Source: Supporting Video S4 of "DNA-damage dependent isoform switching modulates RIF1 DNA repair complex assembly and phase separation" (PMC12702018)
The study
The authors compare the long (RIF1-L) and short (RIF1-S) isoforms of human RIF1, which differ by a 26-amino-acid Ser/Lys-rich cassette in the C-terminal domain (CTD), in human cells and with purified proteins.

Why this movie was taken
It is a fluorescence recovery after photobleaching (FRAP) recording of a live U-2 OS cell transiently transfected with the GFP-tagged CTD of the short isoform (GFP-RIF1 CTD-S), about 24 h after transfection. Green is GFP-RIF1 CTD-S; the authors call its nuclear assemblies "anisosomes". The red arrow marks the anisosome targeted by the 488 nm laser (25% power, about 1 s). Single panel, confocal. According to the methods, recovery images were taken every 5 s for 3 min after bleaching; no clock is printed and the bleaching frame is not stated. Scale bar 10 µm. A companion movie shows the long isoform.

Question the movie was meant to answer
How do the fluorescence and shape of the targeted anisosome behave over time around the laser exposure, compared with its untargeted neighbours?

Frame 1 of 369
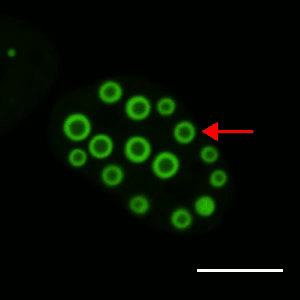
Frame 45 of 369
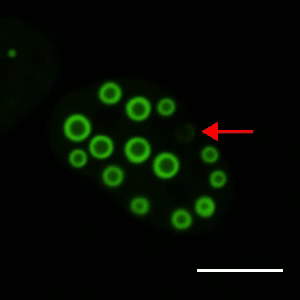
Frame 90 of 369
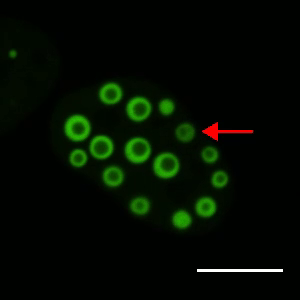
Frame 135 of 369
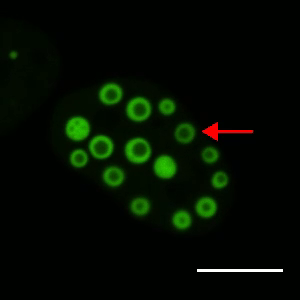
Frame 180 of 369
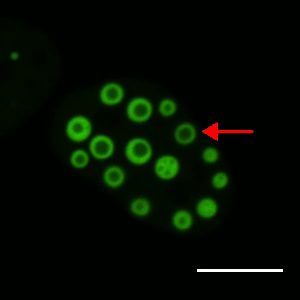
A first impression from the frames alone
The pulse probably triggers core loss, with a delay of up to one image. Seen: the first bleached image still shows a faint ring of near-original size. The next image shows a dim, even, narrower disc. At the background rate, a collapse in that interval would be expected by chance about one time in forty. Inference: local heating, photochemistry or crosslinking weakens the wall or changes osmotic balance, so the FRAP pulse perturbs the structure it is measuring and early recovery partly reflects compaction. One target cannot establish this.

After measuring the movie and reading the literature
Bleaching pulse probably collapses hollow RIF1 protein balls
In this movie one hollow nuclear protein ball keeps its size in the first image after the bleaching flash and is a smaller solid ball 5 seconds later; unflashed neighbours collapse too (12 times among 14 bodies in about 3.5 minutes), so the flash is the probable but unproven trigger, and the paper already reports the collapse after bleaching.

RIF1-S anisosomes are hollow shells of GFP-tagged protein. The first reader proposed that the bleaching pulse probably destroys the hollow core, with a delay of up to one image. The decisive tests (sham pulses, graded power, many cells) cannot be run here, so what follows separates an observed collapse from an inferred cause.

The collapse is real, in the one targeted body of this movie. Frame 45 is the first image after the pulse and frame 54 the next, about 5 s later. The outer radius was 10.75 px before, 10.5 px at frame 45 with a faint ring, and 9.0 px at frame 54 with a flat interior. Small cavities then open and merge, which refilling of an unchanged shell or a focus slip would not give.

Chance is a serious rival in this cell. Fourteen untargeted bodies collapsed 12 times in 492 intervals, 2.4% per image, with the same shrinkage. The target itself collapses again at frame 198 without a pulse.

Other data favour a trigger. All three pulsed bodies in the FRAP movies lost their hollow shape, but only this one within 5 s: the L target kept full radius for 25 s, and a half-bleached 5KQ body rounded up over 3-9 s. In the paper's Fig. 7K, 21 of 21 bleached S bodies are solid balls within about ten images. At the neighbour rate 22% would be; the chance of 21 of 21 is about 1e-14, or 7e-5 at a fourfold rate. This assumes that hand-scored balls are the same event and that one cell's rate is typical, which larger bodies that never collapsed call into question. I put the trigger at about 80% for scored S bodies. For L, collapse comes later than the reader's window.

Mechanism is untested. The L delay argues against brief heating alone. The 5KQ body's bleached arc stayed in place while its bright crescent pulled away, which fits local damage; but both parts also gained signal, so slow mixing or refilling remains possible.

The compaction claim came out mostly against: untargeted collapses raise the region mean by 2-10%, while the target rose 3.4-fold in its first step.

The central finding is not new. The paper says anisosomes disintegrate with laser exposure, shows it in Fig. 7F and plots its timing in Fig. 7K. I did not find there the neighbour baseline, which is the only addition. Cavity bursting and regrowth are known in DNA droplets (PMC10275875).

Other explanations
1. Coincidence with spontaneous collapse (about 12%). For: 12 collapses among 14 unpulsed neighbours, and the target itself at frame 198, with the same shrinkage. Against: 2.4% for this body in one image; very unlikely for 21 of 21 S bodies if Fig. 7K scores the same event.
2. Optical refilling of an unchanged bleached shell (about 3%). For: signal at frame 45 is weak. Against: outer radius 10.5 to 9.0 px, then cavities form anew and coarsen.
3. Focus slip (about 2%). Against: several-cavity intermediates, stable centre, asynchronous neighbours.
4. Already collapsed at frame 45, the ring being a bleach-pattern remnant (5-10%; concerns only the delay, not the trigger). Against: edge at 10.5 px.
5. Pulse or imaging light also destabilises the neighbours (open). For: 0 onsets before, 12 after. Against: too few intervals before; no distance relation. If true, the 'background' is itself light-induced.

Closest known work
Nearest: PMC12702018, the source paper (opened): the same event, attributed to laser exposure, with timing plotted. Left as new: only the neighbour baseline (12 onsets in 492 intervals, one cell) and the re-collapse of the target.
PMC10275875 (passages opened): vacuoles in DNA droplets appear, grow and burst in cycles; similar cavity cycle, but in vitro and enzyme-driven, not laser-triggered.
PMC11465050 (passages opened): hollow nuclear poly-PR condensates with low recovery after full bleaching; the passages returned mention no bleach-induced collapse.
PMC4169462 (listing only): GFP photoswitching artefacts in FRAP, not structural. PMC7939456 (listing only): nuclear GFP-Mx1 condensates, not checked for this effect.
Searches on laser or bleach effects on condensates and shells gave nothing closer; limited to open papers and title/abstract matching.

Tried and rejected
Tracker at the bleach image: unusable (dim; centroid pulled by arrow and neighbours), replaced by sector-limited profiles. Distance effect on neighbour collapses: none. Pre- versus post-pulse neighbour rate: uninformative (0 of 52 against 12 of 440). Compaction as a main source of recovery in the ROI mean: not supported (2-10%). Collapse within 10 s as a general rule: fails for the L target. Scoring cavities in mmc4 and mmc5: not possible. Drift as cause of the 5KQ arc: at most 0.3 px over frames 1-9.

